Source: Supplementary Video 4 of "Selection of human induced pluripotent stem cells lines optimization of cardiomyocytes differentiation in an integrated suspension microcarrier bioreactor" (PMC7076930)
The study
The authors compare human induced pluripotent stem cell lines, then grow one (FR202, derived from lung fibroblasts) on Geltrex-coated Cytodex 1 microcarriers in a continuously stirred tank bioreactor. The cells are expanded, directed towards cardiomyocytes with CHIR99021 and then IWR-1, kept in glucose-free lactate medium for purification, and returned to RPMI/B27 without insulin for recovery.

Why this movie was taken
It is one of a series filmed at successive stages of the process; this one is from the end of the recovery phase (day 22 in the caption, day 21 in the main text). It shows cell/microcarrier aggregates in a single greyscale transmitted-light view, apparently bright field or phase contrast, with no fluorescent marker. There are 70 frames; frame interval, magnification and scale are not stated, and no clock or scale bar is visible in the frames seen.

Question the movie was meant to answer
Do the aggregates show contractile activity at this stage, and if so, where and with what timing?

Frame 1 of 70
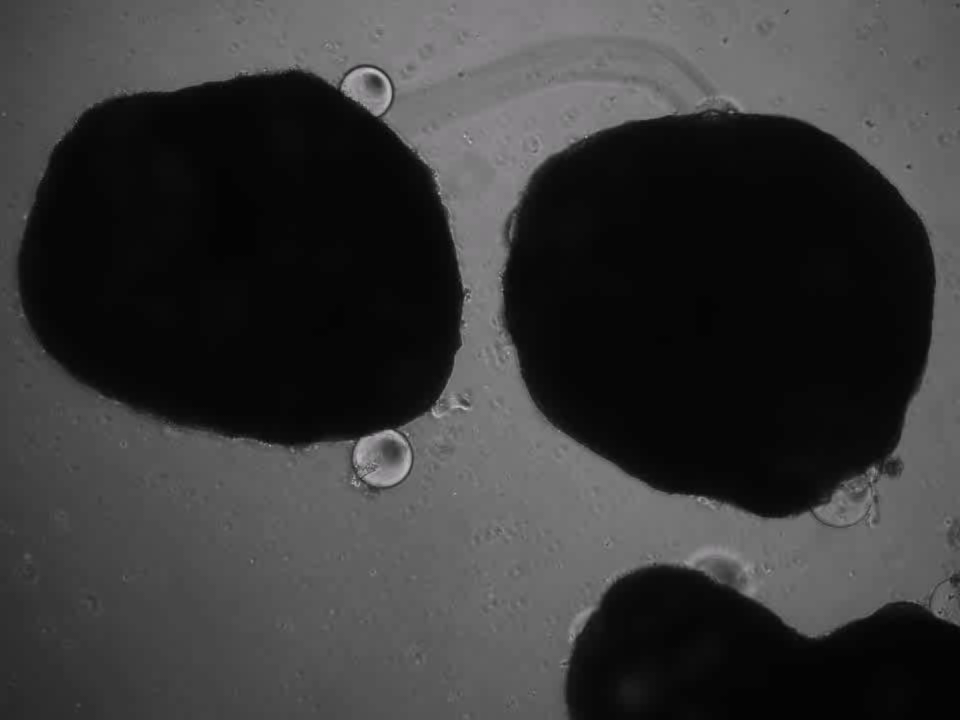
At the end of recovery, the iPSC-derived cells have built dense, multicellular tissues around their microcarriers. The two complete aggregates and the lobed one, probably fused from smaller clumps, are too thick for transmitted light, so only their outlines can report movement. The translucent spheres on their margins are probably Cytodex 1 beads with few cells attached; at the usual bead size of roughly 0.2 mm, each large aggregate would be well over a millimetre across. Small particles around them are probably cell debris, and blebby material clings to some edges.

CHIR99021 activates Wnt signalling to drive mesoderm formation, and IWR-1 then blocks it to favour cardiac fate; lactate without glucose selects for cardiomyocytes, which can burn it. In such cells generally, spontaneous depolarisation admits calcium, ryanodine receptors release more, and the sarcomeres shorten until calcium is pumped away. Gap junctions spread excitation, so a coupled aggregate contracts as a unit, while separate aggregates keep their own rhythms.

The movie tests whether that machinery works here. The aggregates are compact and intact, but one frame cannot show whether they are resting or contracting, or how many of their cells are cardiomyocytes. An attached bead should act as a passive marker, displaced if the tissue beneath it shortens.

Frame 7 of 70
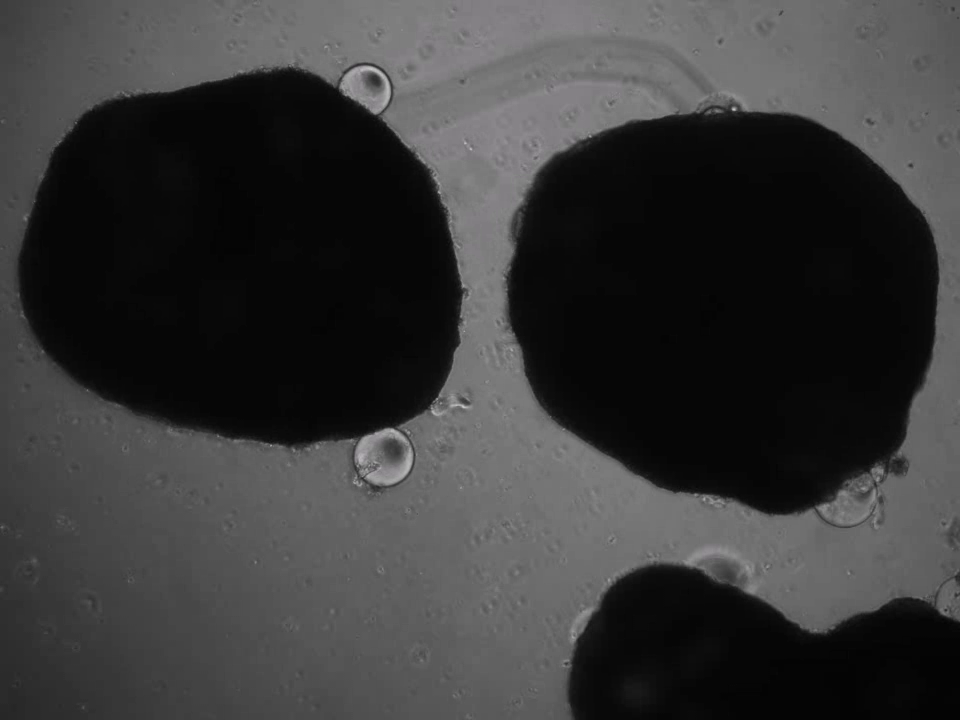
The aggregates are contracting, so at least part of each tissue behaves like working cardiac muscle. The left-hand aggregate makes one twitch, already under way at the start: its outer and lower margins pull inward to a peak around frame 3, its attached beads are carried along, and it returns close to its starting shape by frames 6–7. Loose particles away from the tissues barely move, which argues against a jolt of the dish. The quick pull and slower return fit calcium-triggered sarcomere shortening followed by calcium removal, though calcium is not measured here. Most of the motion is the whole tissue shifting, probably because contraction is uneven.

The neighbouring aggregate is nearly still during that twitch, then draws its facing and lower margins away in frames 6–7. This offset suggests separate pacemaking, as expected without gap junctions between them, but one beat each cannot establish their rhythms.

The lobed aggregate moves at almost the same time as the neighbour. Its right-hand lobe begins to rise in frame 5, then swings sideways with its bead through frames 6–7, at least as far as the neighbour's margin. It is probably contracting too, although a mechanical pull from the neighbour cannot yet be excluded.

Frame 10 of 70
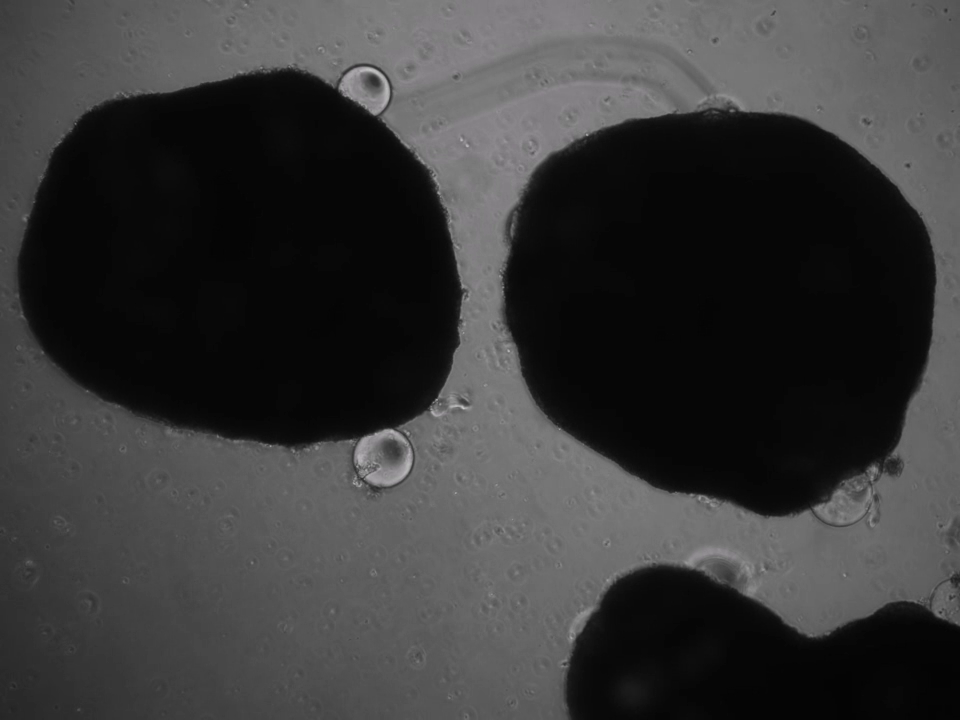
The aggregates are now in different phases of their mechanical cycles, which strengthens the case for separate pacemaking. The left-hand aggregate stays almost still, with its margins and beads near their starting positions, so its muscle is probably in the rest between beats.

Its neighbour is swinging back from the pull of frames 6–7. The margin facing the left-hand tissue returns outward, but the far margin and lower bead move the same way, mostly over frames 8–9, before settling. This is largely a shift of the whole tissue, which fits relaxation and recoil as calcium is cleared, though uneven shortening on the far side could add to it.

The lobed aggregate completes a twitch of its own size. Its right-hand bead reaches its farthest point in frame 8, a frame after the neighbour peaked, and then drops back almost completely by frame 9. The left lobe moves only about a third as far, so the muscle probably works hardest in or near the right-hand lobe. A release this abrupt, while the neighbour lets go in steps, is not what a simple pull from the neighbour would produce, but one beat cannot settle whether the two are linked.

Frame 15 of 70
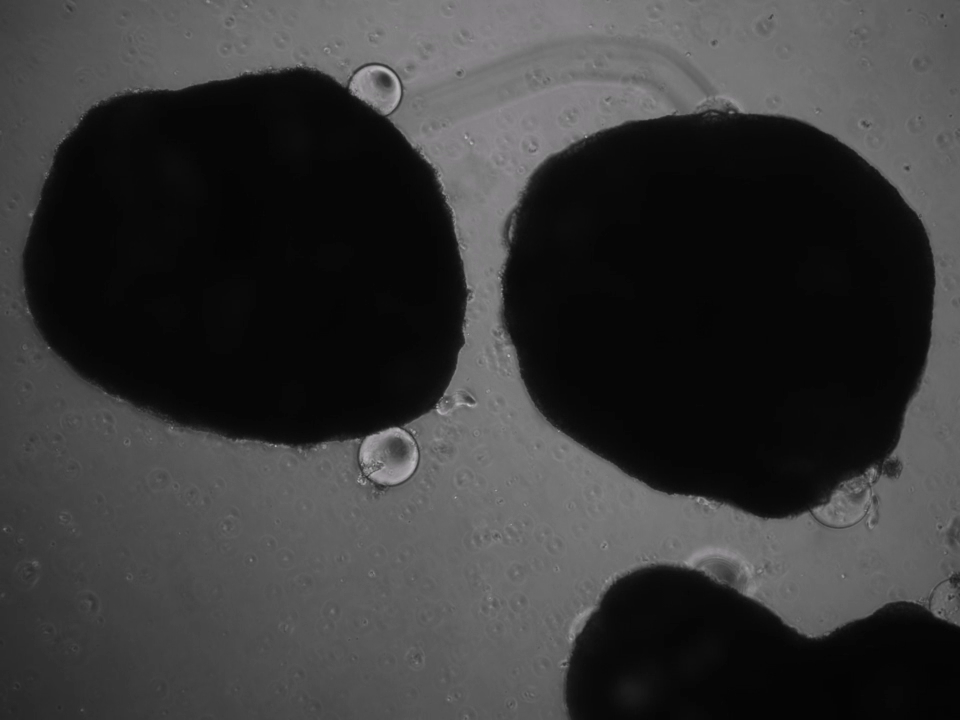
The left-hand aggregate has started its second beat, so its muscle fires repeatedly rather than having twitched once. The first sign is a small change of shape in frame 13: the tissue narrows by about half a per cent parallel to the line joining its two beads, and its outer and facing margins move slightly apart. Over frames 14–15 the outer margin pulls inward and the beads move toward the neighbour. The upper bead travels nearly twice as far as the lower one and the aggregate tilts by one to two degrees, so most of the motion is swing. Probably one region shortens first or harder, or pulls against an anchored side. Some particles beside the tissue drift with it while others hold still, as expected if the moving tissue drags nearby fluid.

The first twitch peaked near frame 3, so peaks should be at least about 12 frames apart, though this one may not have peaked yet.

The neighbour stays nearly still, again out of phase. The lobed aggregate has been back at its starting position since frame 9 and stays there, so its earlier movement was a reversible twitch and not settling.

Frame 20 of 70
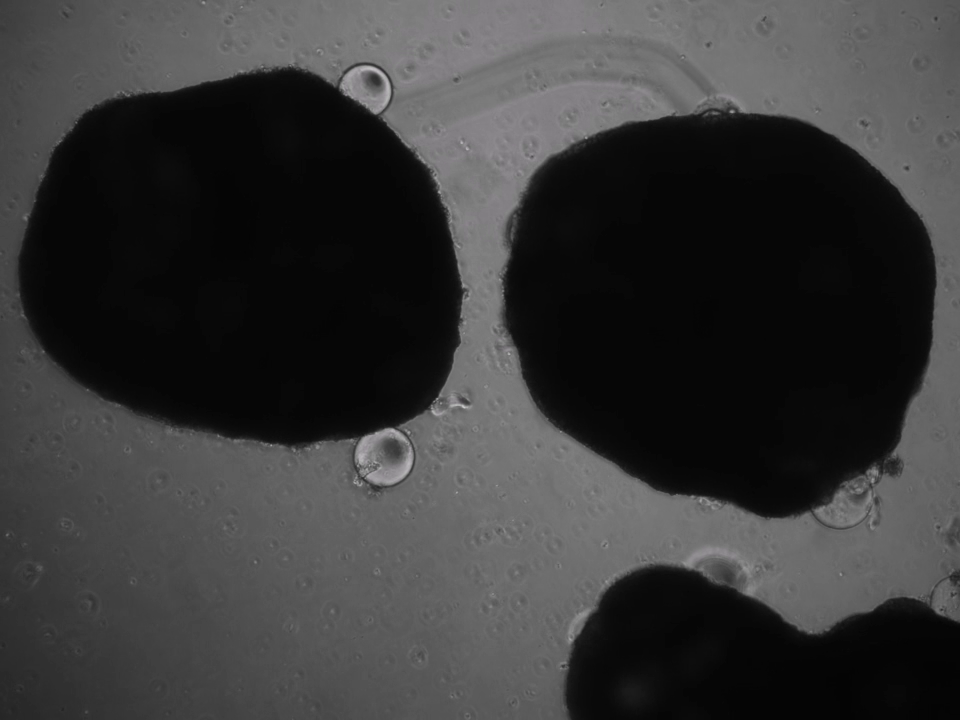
The left-hand aggregate is relaxing from its second beat, and the return confirms that the movement of frames 14–15 was a repeated contraction rather than a drift. The tissue rises further and is most contracted in frame 16, when it shortens by about half a per cent along the line toward the neighbour, roughly at right angles to the narrowing that opened the beat. It releases mostly over 17–18 and settles by 19–20, with its outer margin back out and both beads carried back, the upper one farther. Shortening that changes direction within one beat suggests that regions contract in sequence, or that an uneven tissue rolls.

The first two peaks lie about 13 frames apart. Relaxation takes longer than the pull, consistent with calcium being removed more slowly than it is released.

In frame 20 the lobed aggregate starts its second twitch: its right-hand lobe rises clearly, by nearly as much as at its first beat, before its left lobe moves. The neighbour is only beginning to shift in the same frame. Its first pull came at frames 6–7, so its interval must be longer than the left-hand tissue's.

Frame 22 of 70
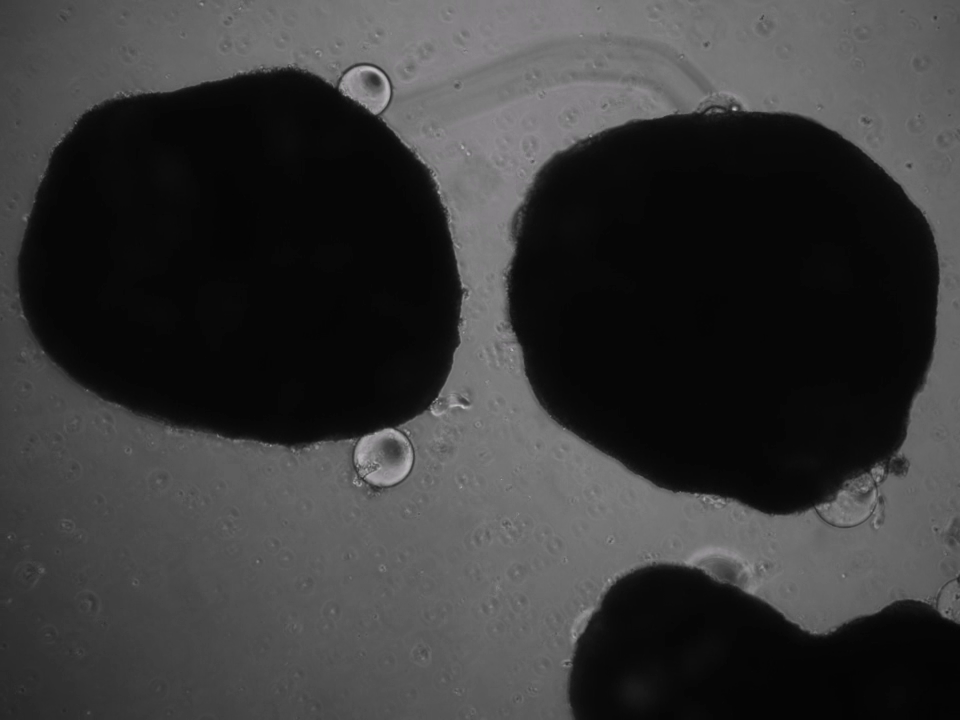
The neighbouring aggregate is in its second beat, so its muscle also fires repeatedly, with a slower rhythm than the left-hand tissue. Its facing margin draws away from the left-hand tissue over frames 21–22, while its lower and upper margins both rise. The far margin and lower bead move outward too, so the tissue mostly shifts as a whole, while its outline shrinks by about half a per cent, which is real shortening. Its first pull came at frames 6–7, giving an interval near 15 frames against about 13 for the left-hand aggregate, which rests here.

The lobed aggregate continues the twitch it began in frame 20. Its right-hand bead swings sideways farther than any margin of the neighbour, and its left lobe follows over less than half that distance. The right-hand lobe has now twice risen before the left lobe moved, which fits excitation or shortening starting on that side. It reached half its lift slightly ahead of the neighbour, so a contraction of its own now seems likelier than fluid drag, although a hidden link remains possible.

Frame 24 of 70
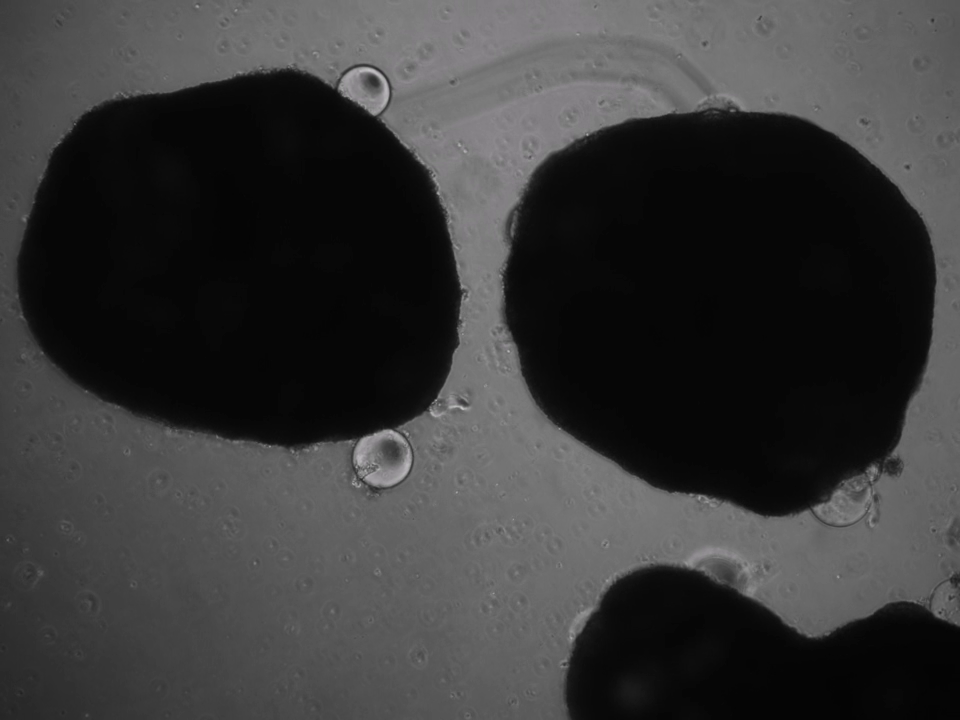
The neighbouring aggregate is relaxing from its second beat, which confirms that the pull of frames 21–22 was a contraction that reverses rather than a drift. Its facing margin eases back toward the left-hand tissue in frame 23 and further in frame 24, while the far margin and lower bead follow the same way. As after its first beat, the whole tissue mainly swings back, as expected if calcium is being cleared and an unevenly shortened tissue recoils. Some loose particles between the two aggregates shift in the same direction, probably pushed by the moving tissue, while the left-hand aggregate remains nearly at rest.

The lobed aggregate relaxes as well, and faster: its right-hand bead makes two-thirds of its return in frame 23 and is home by 24, when the neighbour's facing margin is still creeping back. Its bead also travels farther than the neighbour's margins. Drag through fluid should move it less and later than the tissue driving the flow, so the lobed tissue's own contraction is the better explanation, with a mechanical link still possible.

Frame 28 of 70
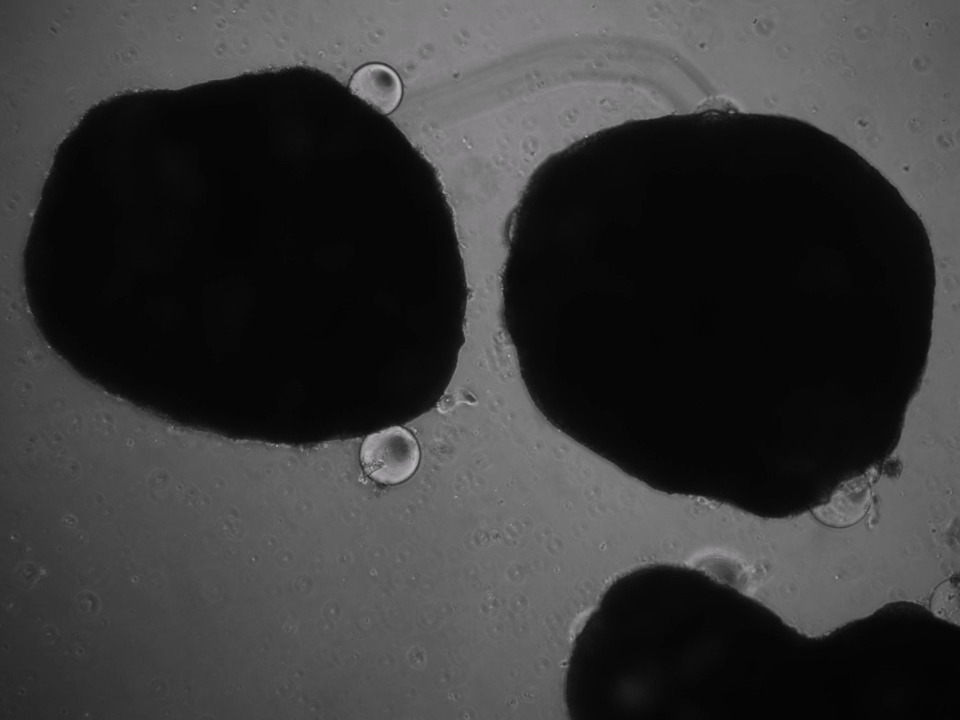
The left-hand aggregate has started its third beat, and its timing suggests a fairly steady pacemaker within the tissue. It rests in frame 25, shows the same slight narrowing parallel to the line of its beads in 26, begins to pull in 27 and travels further in 28, about 13 frames after the second beat began. Its outer margin pulls inward, the lower margin rises slightly and both beads shift toward the neighbour, the upper one again further. The facing margin advances nearly as far as the outer margin pulls in, so most of this is the same swing and tilt. That repeatability, including the small opening change of shape, fits excitation reaching the same contractile region first on each beat. Some particles near the upper bead drift with it while others stay put, again consistent with local fluid drag.

The neighbour finishes its small recoil and comes to rest, so the two tissues remain out of phase. The lobed aggregate is also at rest and does not respond to the left-hand beat.

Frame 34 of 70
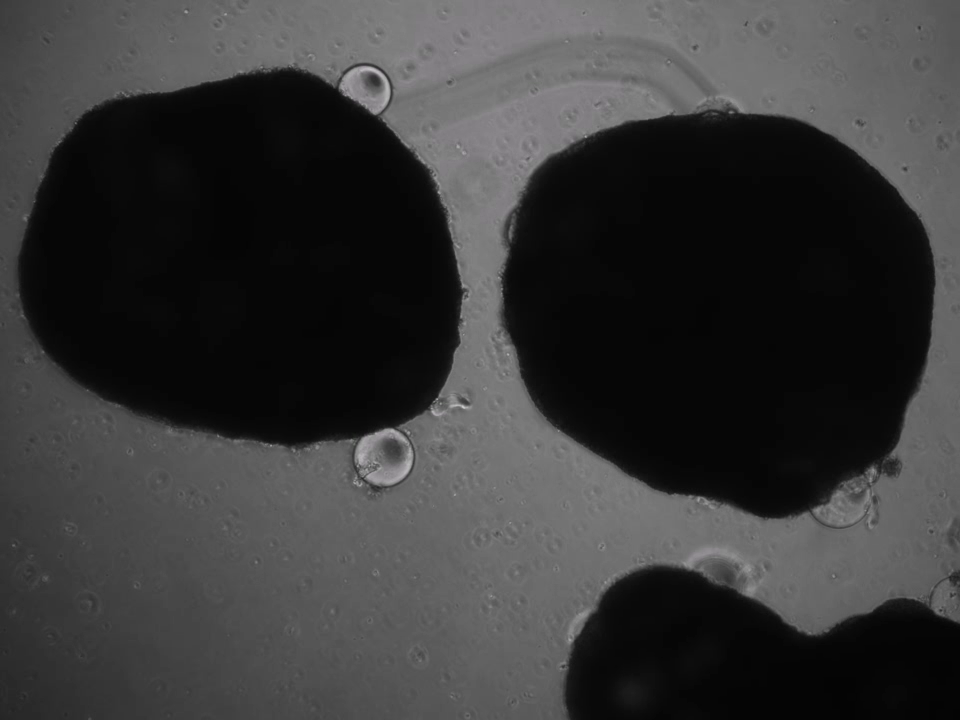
The left-hand aggregate completes its third beat and returns to rest, so its muscle cells now show three contraction–relaxation cycles at nearly constant spacing. The tissue stays shortened through frames 28–29, then makes most of its recoil by frame 30, followed by a small, slow creep into frames 32–34. The peaks fall near frames 3, 16 and 29, about 13 frames apart, as expected of a steady pacemaker. The early release probably follows calcium clearance and crossbridge detachment, while the slow tail may be viscoelastic recoil of the cells, matrix and beads, or residual tension.

The upper bead again returns farther than the lower one, and nearby particles follow it by a smaller distance, as fluid drag would produce.

The neighbour rests throughout, consistent with its slower rhythm of about 15 frames. The lobed aggregate does not wait for it: in frame 34 its right-hand lobe rises again, starting a third twitch about 14 frames after its second, while its left lobe first edges slightly outward. With the neighbour still at rest, nothing visible is pulling on it, so this looks like the lobed tissue's own muscle.

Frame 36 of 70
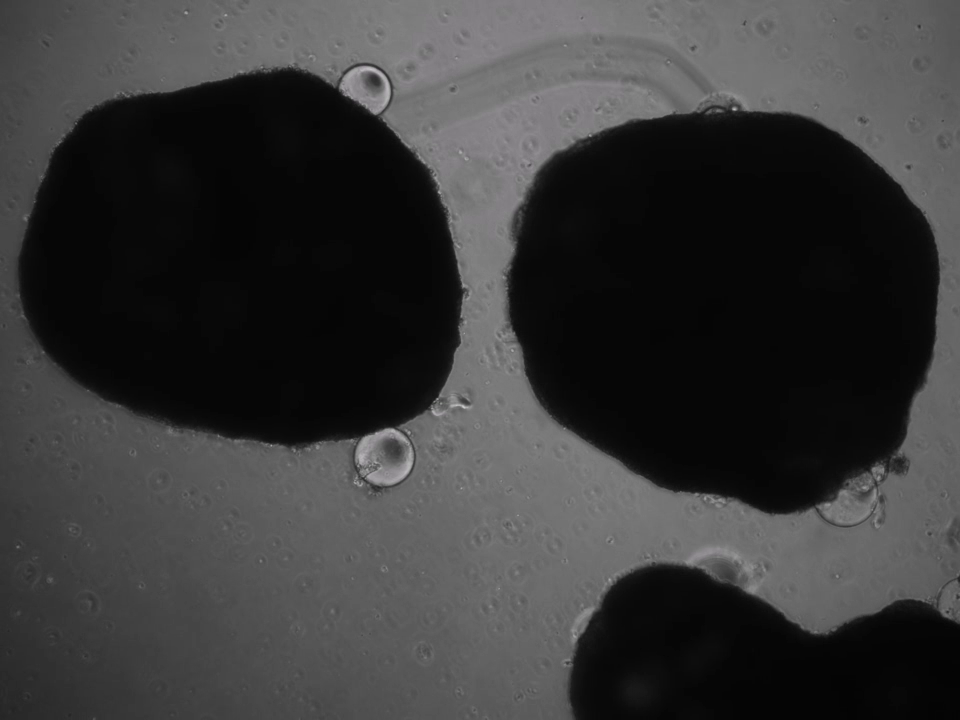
The neighbouring aggregate has started its third beat close to when its slower rhythm predicted, so it too behaves like tissue paced by a fairly steady internal oscillator. Its facing margin begins to withdraw in frame 35 and withdraws further in 36, as its lower margin rises. The onsets lie about 14–15 frames apart, against about 13 for the left-hand aggregate, which rests here. The far margin and lower bead again move outward almost as far, so the tissue mainly swings. A small bead on the facing side also darkens, perhaps because the aggregate rolls slightly out of plane as one region shortens. Some loose particles above the gap between the aggregates drift the same way.

The lobed aggregate is already well into its third twitch, which began in frame 34. By frame 36 its right-hand bead has swung farther than the neighbour's margins and more than twice as far as its own left lobe. It moved almost together with the neighbour at the first beat, slightly ahead at the second and about a frame ahead now. A tether or dragged fluid could not let it lead, and a lead that grows points to a pacemaker of its own, running slightly faster.

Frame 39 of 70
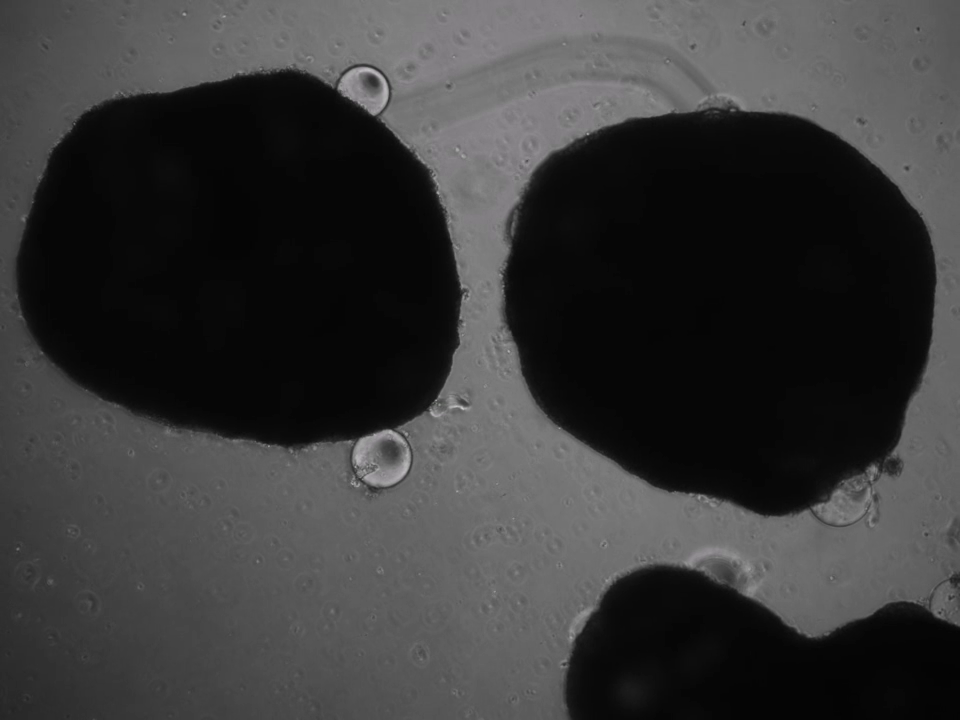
The neighbouring aggregate is relaxing from its third beat, so it too has now gone through three contractions with most of the recoil from the third in view. The tissue holds its contracted position into frame 37, then its facing margin moves back toward the left-hand tissue over frames 38–39. The far margin and lower bead follow. The small bead that darkened during the pull becomes clear again at its rim, which supports a reversible roll as the unevenly shortened muscle lets go, probably following calcium removal.

The lobed aggregate releases first: its right-hand bead is nearly home by frame 38, when the neighbour's facing margin is still well displaced. It therefore led both the pull and the release, as expected of tissue with its own trigger.

The left-hand aggregate opens its fourth beat in frame 39. Its outer margin edges outward while its facing margin holds, and the tissue narrows slightly parallel to the line of its beads. The same small change came just before its second and third pulls, when the neighbour was at rest, so it is probably the first region contracting, although the neighbour's recoil also pushes nearby particles the same way.

